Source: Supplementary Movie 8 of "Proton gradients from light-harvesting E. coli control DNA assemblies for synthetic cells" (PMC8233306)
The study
The authors engineer E. coli to overexpress xenorhodopsin, a light-driven inward proton pump with a GFP or mCherry tag, and combine the bacteria with cell-sized compartments and DNA structures carrying a pH-sensitive triplex motif, to test whether light can be used to act on the compartments.

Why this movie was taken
It is a confocal time series of a giant unilamellar lipid vesicle (GUV) surrounded by E. coli. The GUV carries cholesterol-tagged DNA (0.6 µM), the intended partner of the triplex motif on DNA origami plates. The sample was illuminated with white light, and staple strands that allow the plates to stack edge to edge were added. One panel, shown in green. The legend gives 561 nm excitation, the paper's origami (Cy3) channel, but related figures show Atto488 lipid in green, so what the green reports is unsure; bacterial tags may also contribute. A title card comes first. Clock in minutes; the last frame reads 220 min. Scale bar 20 µm.

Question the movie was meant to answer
Does the GUV's outline or fluorescence change over time under these conditions and, if so, how, where and when?

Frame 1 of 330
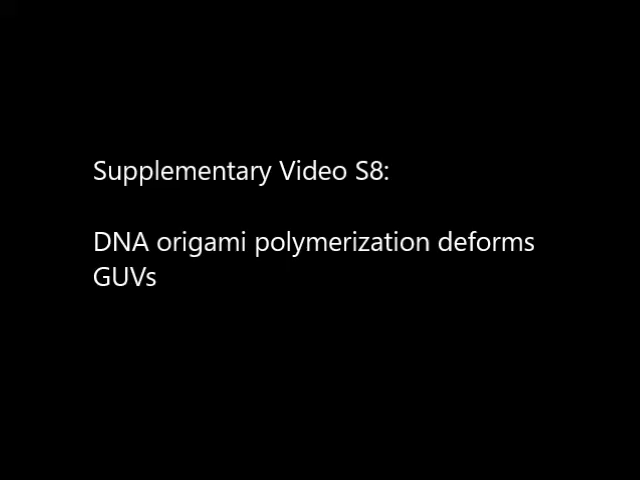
The system pairs living bacteria with a synthetic compartment. E. coli overexpress xenorhodopsin, which absorbs light and pumps protons into the cell, so illuminated bacteria should make the surrounding medium more alkaline. The receiver is a GUV, a fluid lipid bilayer in which cholesterol-tagged DNA strands are anchored and can diffuse. DNA origami plates carry a triplex motif; such triplexes are generally stabilised by protonated cytosines and open as pH rises, which would probably free a strand to pair with the membrane DNA. Added staples then let neighbouring plates stack into a stiffer sheet, loosely like a cell cortex.

The experiment probes whether that chain, from light to pH to plate binding to stacking, can reshape a membrane. A GUV under tension stays round, so lasting deformation would need spare membrane area or lost volume as well as a scaffold able to resist relaxation. Osmotic shrinkage, bacterial contact or adhesion could also distort it.

The state of the GUV and bacteria is still unknown, because only a title card is visible. Its statement that origami polymerization deforms GUVs is the authors' conclusion. The first image must supply the baseline outline and signal, and the signal's source, origami or lipid, remains unsettled.

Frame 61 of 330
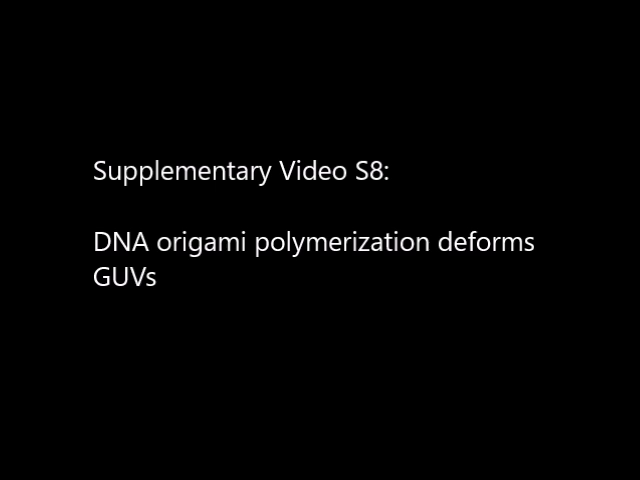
The GUV and its bacteria have still not been imaged: the title card is unchanged, so this stretch carries no information about membrane shape, plate binding or proton pumping, and it should not be counted as a quiet phase in the vesicle's response. No experimental clock has appeared either, so none of the 220 minutes can yet be assigned.

When the vesicle does appear, its starting state will matter. A smooth, round GUV with a faint or even rim would fit a membrane that is still tense or not yet stiffened by plates, whereas an outline already flattened or wrinkled would mean that deformation, or an osmotic mismatch, came before the recording.

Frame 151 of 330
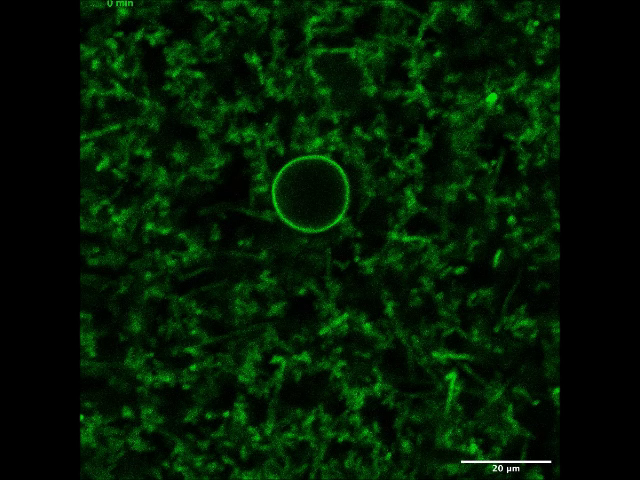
At 0 min the GUV is at its baseline: a closed, apparently relaxed-to-round vesicle about 17 µm across, whose smooth circular outline shows membrane tension and internal pressure still setting its shape. No stiff shell is visibly bending it. The rim is nearly even all round, so whatever carries the label is spread over the fluid bilayer rather than gathered in patches. That fits a lipid dye, but also plates that bound before recording began, so a bright rim here does not by itself show pH-triggered attachment. The lumen stays dark, meaning the bilayer keeps bacteria and most label outside.

E. coli crowd the medium as clumps and rods, and their signal may come from the pump's tag, spectral overlap or plates stuck to cells. Some are long filaments, probably from division stalled by overexpression stress. Cells close to the vesicle do not dent it, so crowding alone is not deforming the membrane at this point.

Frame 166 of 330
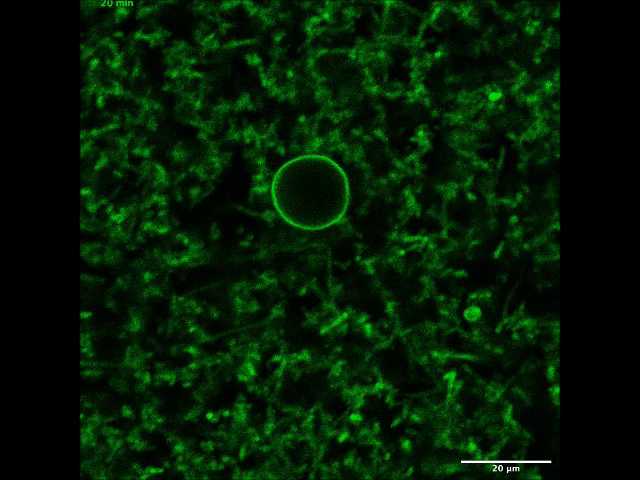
By 20 min the GUV is still a closed, almost round vesicle, but its outline may be starting to yield. It is slightly shorter from top to bottom while its width is unchanged, and its lower flanks look a little flatter. A membrane under full tension would resist this, so the vesicle probably has a little slack area, from fluctuation or slight volume loss. Early plate stacking is also possible, but a change of only a few percent could be a passing undulation or a small focus shift, and needs to persist to count. The rim is no clearly brighter or patchier, so there is no sign of a large new wave of label binding.

Many rods and filaments keep their places, suggesting a settled bacterial bed that is not sweeping past and pushing on the vesicle. A filled sphere about 4 µm across has appeared among them, perhaps a rounded, wall-damaged cell or a small vesicle or aggregate that drifted into the plane.

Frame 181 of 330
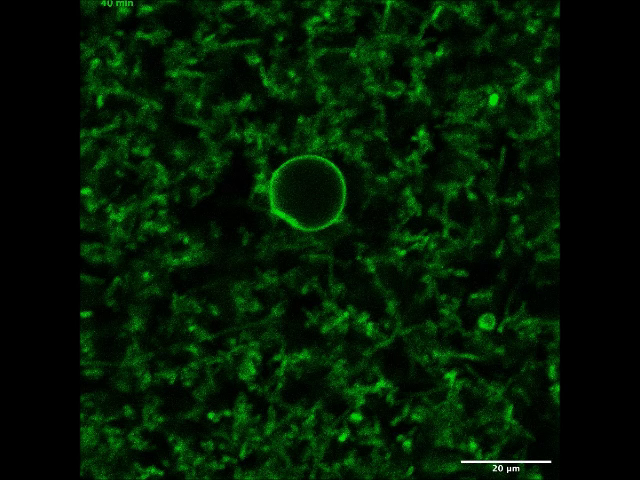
By 40 min the GUV membrane has changed locally: its lower-left flank has straightened into a bright, thickened facet about 7 µm long and has moved inward by roughly half a micrometre. The left flank just above it has also straightened and its band has broadened, so the two stretches already meet at a distinct corner; the upper right and right membrane stays thin and curved. In a fluid bilayer, free label would spread out, so something is probably holding signal and shape together there. A patch of stacked plates bound to the membrane DNA could do both. Bacteria are an equally serious alternative: at 20 min a clump and a filament reached this same flank, and now only a faint strand still leads to the corner, so that material may have spread against the membrane and added its signal. Another clump now touches the left flank.

Away from these stretches the vesicle is nearly round, so the slight overall flattening at 20 min has not progressed. The GUV shifted by under 1 µm, whereas the small sphere drifted nearly 4 µm through a mostly settled bacterial bed. Its rim now outshines its centre, favouring a vesicle or rounded cell over a solid aggregate.

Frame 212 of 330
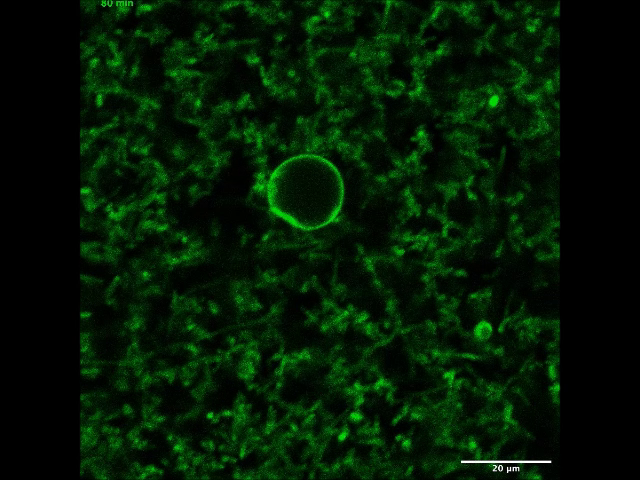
The GUV is holding its local deformation rather than relaxing it. The lower-left facet is still there at 60 and 80 min, in the same part of the rim and straight, with its corner at the left flank unchanged. An undulation of a fluid membrane would fade within seconds, so something is sustaining this shape: a patch of stacked plates, or a bacterium pressed against or adhering to the bilayer. Persistence rules out a passing fluctuation but does not separate these two. The facet has not clearly lengthened, as a steadily growing plate lattice might be expected to do.

Two other stretches are changing. The left flank, next to a bacterial clump, gives a band that has widened to about 2.6 µm with a soft inner edge, which could be label gathering or bilayer sloping through the section. The lower-right flank is brighter, a second site of accumulation or contact, though bacterial material already touched it at 40 min. The section is slightly narrower than at the start, about 16.1 against 16.6 µm in equivalent diameter, so a small volume loss is possible, but the lumen stays dark and the membrane looks intact. Most neighbouring bacteria keep their places, while the small sphere moves about 2 µm, mostly after 60 min.

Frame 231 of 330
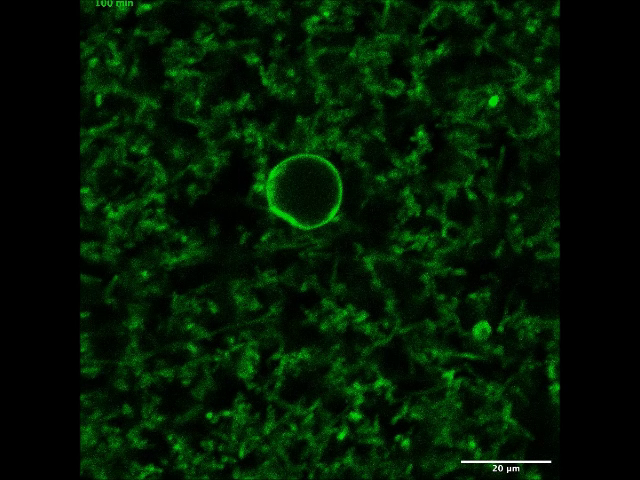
The GUV keeps its deformation for another 20 minutes, and the change now reaches its upper-left flank. The lower-left facet itself is steady: it stays straight, with the same corner at the left flank, so there is no real inward denting to explain. A stiff patch of stacked plates would hold such a flat segment, but a bacterium held along the same stretch could too.

The broad, hazy band of the left flank now extends into the upper-left flank, where the membrane signal has widened toward the lumen. This may be bilayer that slopes through the optical section, which would mean the distortion extends in depth, or it may be more label gathering there. The lower-right flank stays thick and slightly flattened beside bacterial material.

The upper-right and right membrane remains thin and curved. The section continues to narrow very slowly, to about 16.0 µm in equivalent diameter, roughly 4% below the start, through slight volume loss or because the vesicle no longer lies with its widest level in the section. The GUV moves less than 0.5 µm among settled bacteria, which argues against fresh crowding as the cause.

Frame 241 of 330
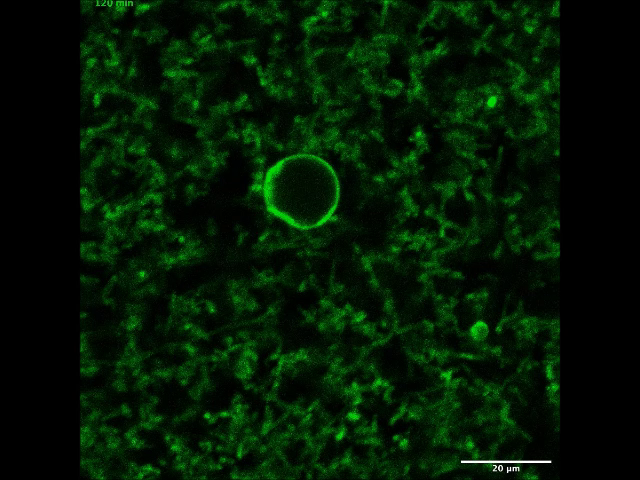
The GUV's deformation is spreading along its membrane. By 120 min the upper-left flank, which was only a hazy band at 100 min, has become a bright, thickened and flattened stretch about 5 µm long. The lower-left facet persists, so much of the left side is now made of flattened segments meeting at corners. The lower-right thickening also looks somewhat longer and straighter. Brightened membrane now makes up roughly two fifths of the outline, against a quarter at 40 min.

Several separate, lasting patches favour membrane-bound material that locally stiffens the bilayer, probably stacked plates, over one bacterium pressing at one site. No new filament is seen arriving at the upper-left flank, but a bacterial clump sits just outside the left flank, and cells above or below the section could still contribute. Sloping bilayer could also account for part of the thickness.

The right and upper-right membrane stays thin and curved. The section is about 5% narrower than at the start, at about 15.8 µm, so a slow overall narrowing accompanies the regional change. The GUV's shift of about 0.6 µm is largely shared by its neighbours, suggesting common drift.

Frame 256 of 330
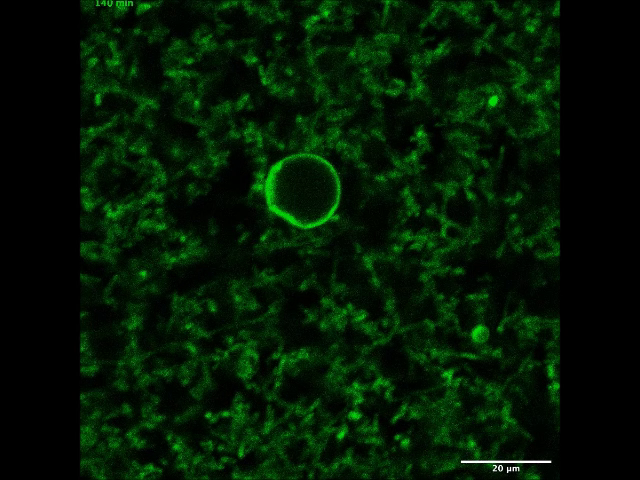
The GUV is holding its left-sided deformation while the lower-right band extends. At 140 min the lower-left facet is still straight and meets the left flank at a distinct corner. Above that corner, the thick signal runs almost without a break to the upper-left flank. Its soft inner edge still allows for bilayer sloping through the section as well as for accumulated label.

These neighbouring segments have kept their corners, so they probably behave as stiff patches joined by more flexible membrane, as separately stacked plate sheets might. Bacteria held against the left side remain possible. The lower-right brightening now runs round toward the bottom of the vesicle, which was thin and dim at 120 min; it has become smoother and more drawn out, so material there may be spreading along the bilayer or shifting into the section.

The right and upper-right membrane is still thin and curved, and the lumen is dark. If plates are responsible, they have not closed into a shell around this section. The section has barely narrowed since 120 min. The GUV's roughly 0.3 µm shift is shared by nearby bacteria, so no new push is evident.

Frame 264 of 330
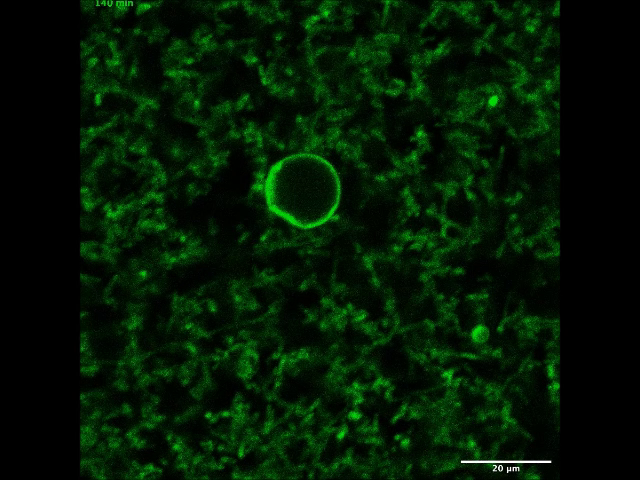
The GUV and its bacteria have not advanced in experimental time: the clock still reads 140 min, and the straight lower-left facet, the thick left flank and the surrounding rods are all exactly as before. Even the fine grain of the signal is the same, so this is one recorded image held on screen. A truly stable vesicle would still show new detector noise and small bacterial movements.

The unchanged outline is therefore no further evidence that the membrane patches are rigid or that the deformation has reached a plateau. The choice between stacked plates stiffening the bilayer and bacteria held against it also stands where it did. With images about 20 minutes apart, the movie can show which shapes last, but not how quickly the membrane bends between them. The next time point will be the real test of whether the left-sided patches hold, spread or relax.

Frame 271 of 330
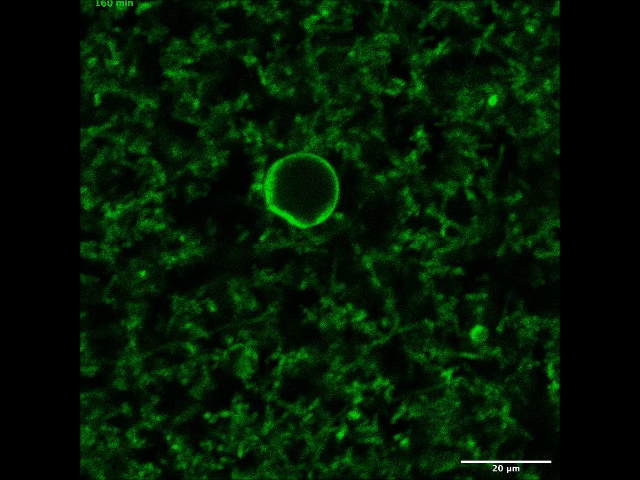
The GUV's deformation is now extending at its lower end while easing at the upper left. By 160 min the bright lower-left facet has lengthened by about 1.5 µm toward the bottom of the vesicle, staying straight rather than denting inward, and the lower-right flank has become straighter and thicker, so the two meet at a blunt point at the bottom. Fluid membrane under even tension would round off such a point, so the flanking segments are probably stiff, as stacked plates bound to the bilayer would be.

The lower-right flank gives useful evidence: the bacterial material that touched it at 140 min is now separated by a narrow dark gap, yet the flattening has increased. That weakens bacterial pushing as the cause there, at least in this section.

The upper-left stretch has lost its sharp, bright end and curves more smoothly into the upper rim. Its patch may have shifted or tilted out of the section, so it was less fixed than its persistence at 140 min suggested. The section has narrowed to about 15.6 µm, 6% less than at the start. Slow volume loss would give the membrane the slack that flat segments need, but a vesicle cut away from its widest level would also look smaller. The lumen is dark, with no sign of rupture.

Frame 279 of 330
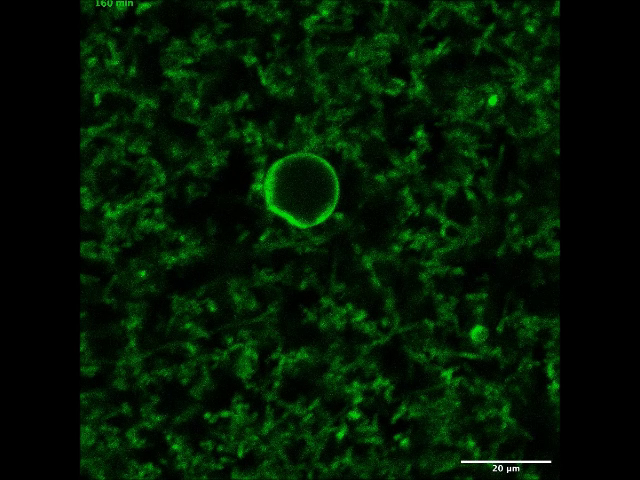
The GUV and its bacteria have not moved on in experimental time: the clock still reads 160 min, and vesicle outline, rods and small sphere are all identical, so this is the same recorded image held on screen. It says nothing new about whether the deformation is stable.

The held image does sharpen one comparison. Outside the straight lower-left facet the medium is nearly empty, with the closest distinct rods a few micrometres away, and the facet is brighter than most of the surrounding bacteria and continuous with the rim. That makes a bacterium pushing from outside less likely there, although one lying flat along the membrane, or above or below the section, could be hidden. Label held on the bilayer, probably as stacked plates, fits better. The left flank remains less clear, because a bacterial clump touches it directly and could contribute to both its signal and its flattening.

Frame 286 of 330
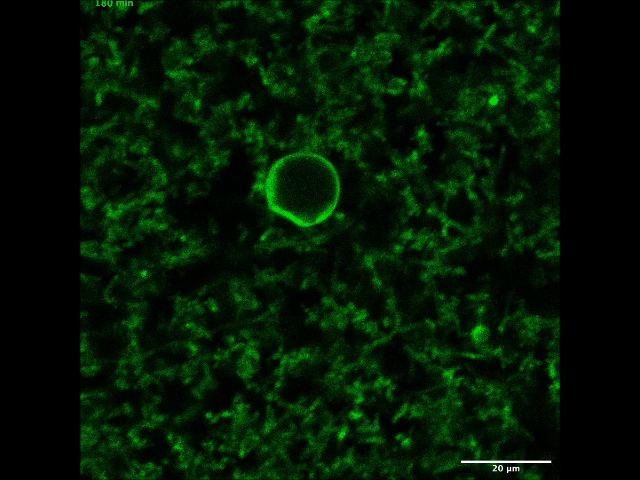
The GUV is holding a faceted shape that is far from what surface tension alone would produce. At 180 min the lower-left facet and its corner with the left flank remain, and the facet's bright end has now reached the bottom of the vesicle, where it meets the lower-right segment at a slightly sharper point. Straight segments that lengthen while their corners stay in place fit stiff patches growing along the bilayer, probably stacked plates, although a small tilt through the optical section could bring more of an existing patch into view.

The upper-left flank keeps the thickness it had at 160 min without regaining the sharp, bright end seen earlier, so the easing there has neither reversed nor gone further. The thick left flank still touches bacteria, leaving their contribution open.

The right membrane is still thin, but the top now gives a broader, dimmer band, probably bilayer sloping through the section. The section has narrowed a little more, to about 15.5 µm, and the lumen is dark, so there is no rupture, but slow volume loss is possible. The GUV's roughly 0.3 µm shift is largely shared by nearby bacteria and the small sphere, consistent with common drift.

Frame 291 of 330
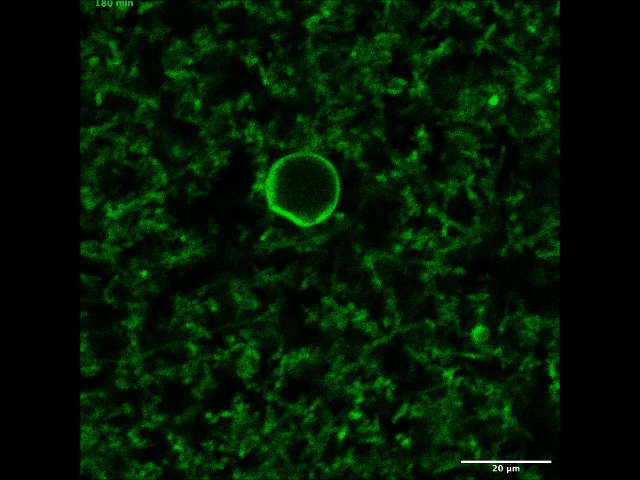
The GUV and its bacteria have not advanced in experimental time: the clock still reads 180 min, and the faceted lower-left membrane, blunt bottom point, thick left flank and surrounding rods are unchanged, so this is the same recorded image held on screen. It adds no evidence that the membrane patches are rigid or that the deformation has stopped developing.

The held image leaves the balance of explanations where it was. Stacked plates bound to the bilayer remain the likelier cause at the lower-left facet, where few bacteria lie directly outside, while the left flank still has a bacterial clump against it. The next time point can test this: stiff patches should keep their corners even if they turn or tilt, whereas membrane held in place only by bacteria should round up if those cells move away.

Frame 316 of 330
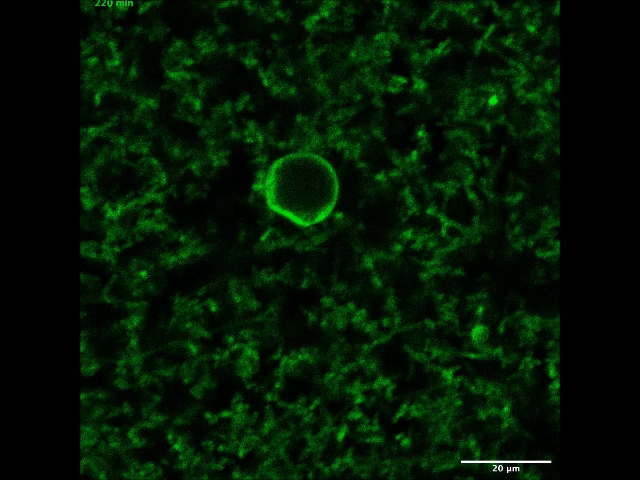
The GUV keeps its corners to the end of the recording. At 200 and 220 min the lower-left facet is straight, and its corner with the left flank and the bottom point it forms with the flattened lower-right flank are about as sharp as at 180 min. Corners lasting this long fit stiff patches, probably stacked plates on the bilayer, joined by membrane that can still bend. Brightened membrane stays at about half the outline, so spreading has levelled off since 160 min. The bacteria barely move, so whether the left flank would round up without its attached clump remains untested.

The top and, more weakly, the upper-right membrane give a broader but dimmer band, with about the same total signal as before, and a haze reaches into the lumen above the bottom point. That favours bilayer sloping through the section over new stiffening material there. The section is about 2% narrower than at 180 min and, at 15.2 µm, about 9% narrower than at the start. The bacterial bed has stayed in focus over the last 80 min, so a shift of the whole field is unlikely to explain the late narrowing; the vesicle has either lost some volume or moved in height by itself. The rest of its lumen stays dark.

Overall, a round GUV became lastingly faceted, starting locally by 40 min. This movie alone does not show that light-driven pH change caused it.

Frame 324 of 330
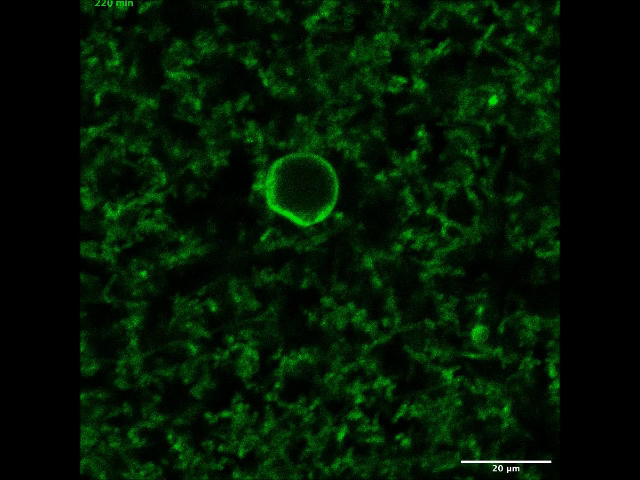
The GUV and its bacteria have not advanced in experimental time: the clock still reads 220 min, and the faceted membrane, attached left-flank clump and surrounding rods are unchanged, so this is the final recorded image held on screen. It cannot show whether the deformation has stopped.

The held image does show that the membrane is brightest where it is most deformed, along the lower-left facet and bottom point. At the top, bacteria lie almost against the rim, yet the membrane there is only half as bright and still curved, its band broad and soft rather than condensed. Bacterial proximity alone therefore does not predict flattening, which favours material on the bilayer, probably stacked plates, as the stiffening element. The left flank remains ambiguous, and sloping bilayer may add to its thickness. Vesicles kept dark, or without staples or the pump, would be needed to tie this shape change to light-driven alkalinisation and stacking.

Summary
Illuminated E. coli carrying xenorhodopsin should take up protons and raise the medium's pH. This would probably open the triplex motif and let origami plates pair with the DNA anchored in the GUV's fluid bilayer; added staples could then link the plates into stiff sheets. None of these molecular steps is directly visible here.

At 0 min the GUV is round, about 17 µm across, with a thin, nearly even rim. At 20 min its outline is at most slightly flattened. By 40 min a bright, straight facet has formed on the lower-left flank and meets a straightened left flank at a corner. Both last to the end; the facet never dents inward by more than about 0.3 µm. The left flank thickens from 40 min, the upper left by 120 min, and between 140 and 180 min the facet lengthens to meet the lower-right flank at a blunt bottom point. Brightened membrane grows from about a quarter of the outline at 40 min to about half by 160 min, then levels off. The section narrows steadily, by about 9% in diameter, without visible rupture. Stacked plates locally stiffening the bilayer fit best.

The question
Yes, both outline and fluorescence change, and the movie shows this clearly for one GUV. The round, even membrane at 0 min (frame 151) gains a bright, flat lower-left facet by 40 min (frame 181). Thickening spreads along the left and upper-left flank (frames 241 and 256), and the bottom becomes pointed (frames 271-286) and stays so to 220 min (frames 316-324). The right membrane changes least; the top only softens and dims. The narrowing could be volume loss, which would supply slack, or the vesicle moving off its widest level; the bacterial bed stays in focus late on, so the whole field did not simply shift.

The cause is answered only partly. Label identity is uncertain, bacteria touch the left flank, a bacterial clump lay at the facet site just before it formed, and sloping bilayer could thicken the rim. Companion movies help: a GUV whose rim gains origami under illumination, with no stacking staples mentioned, stays round for 160 min (Movie 7), and one among dense bacteria with triplex-forming DNA alone stays round for 60 min (Movie 6). So neither bound plates nor bacterial crowding necessarily deforms a GUV, which fits a role for stacking. In other work, flat origami left deflated GUVs without significant shape change (PMC5824810). These are different vesicles with unknown slack; matched dark, no-staple and no-pump controls are still needed.

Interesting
The facet keeps its orientation for about 180 min. A free vesicle this size in water should rotate noticeably by Brownian motion in that time, so the GUV is probably tethered to the bacterial bed, the chamber floor or a surrounding DNA network. The right edge draws in by about 2.5 µm while the left edge moves about half as far and stays against its bacterial clump, which points to an anchor there. Moderate confidence; track a few marked membrane spots in 3D, with and without bacteria.

Deformation starts at one site and stays uneven. Plates may nucleate a patch that then grows, or a bacterium may seed it by contact or local alkalinisation. Low to moderate confidence; image lipid, plates, bacteria and a pH dye in separate channels, and compare with uniform pH increase without cells.

The bacterial bed shows no obvious growth in 220 min, and many rods and filaments keep their places. The cells may be nutrient-limited, stressed by overexpression or trapped in a DNA network. Moderate confidence about slow growth, since one section can miss divisions; test with viability dyes, colony counts and empty-vector cells, and measure pumping late in the recording.

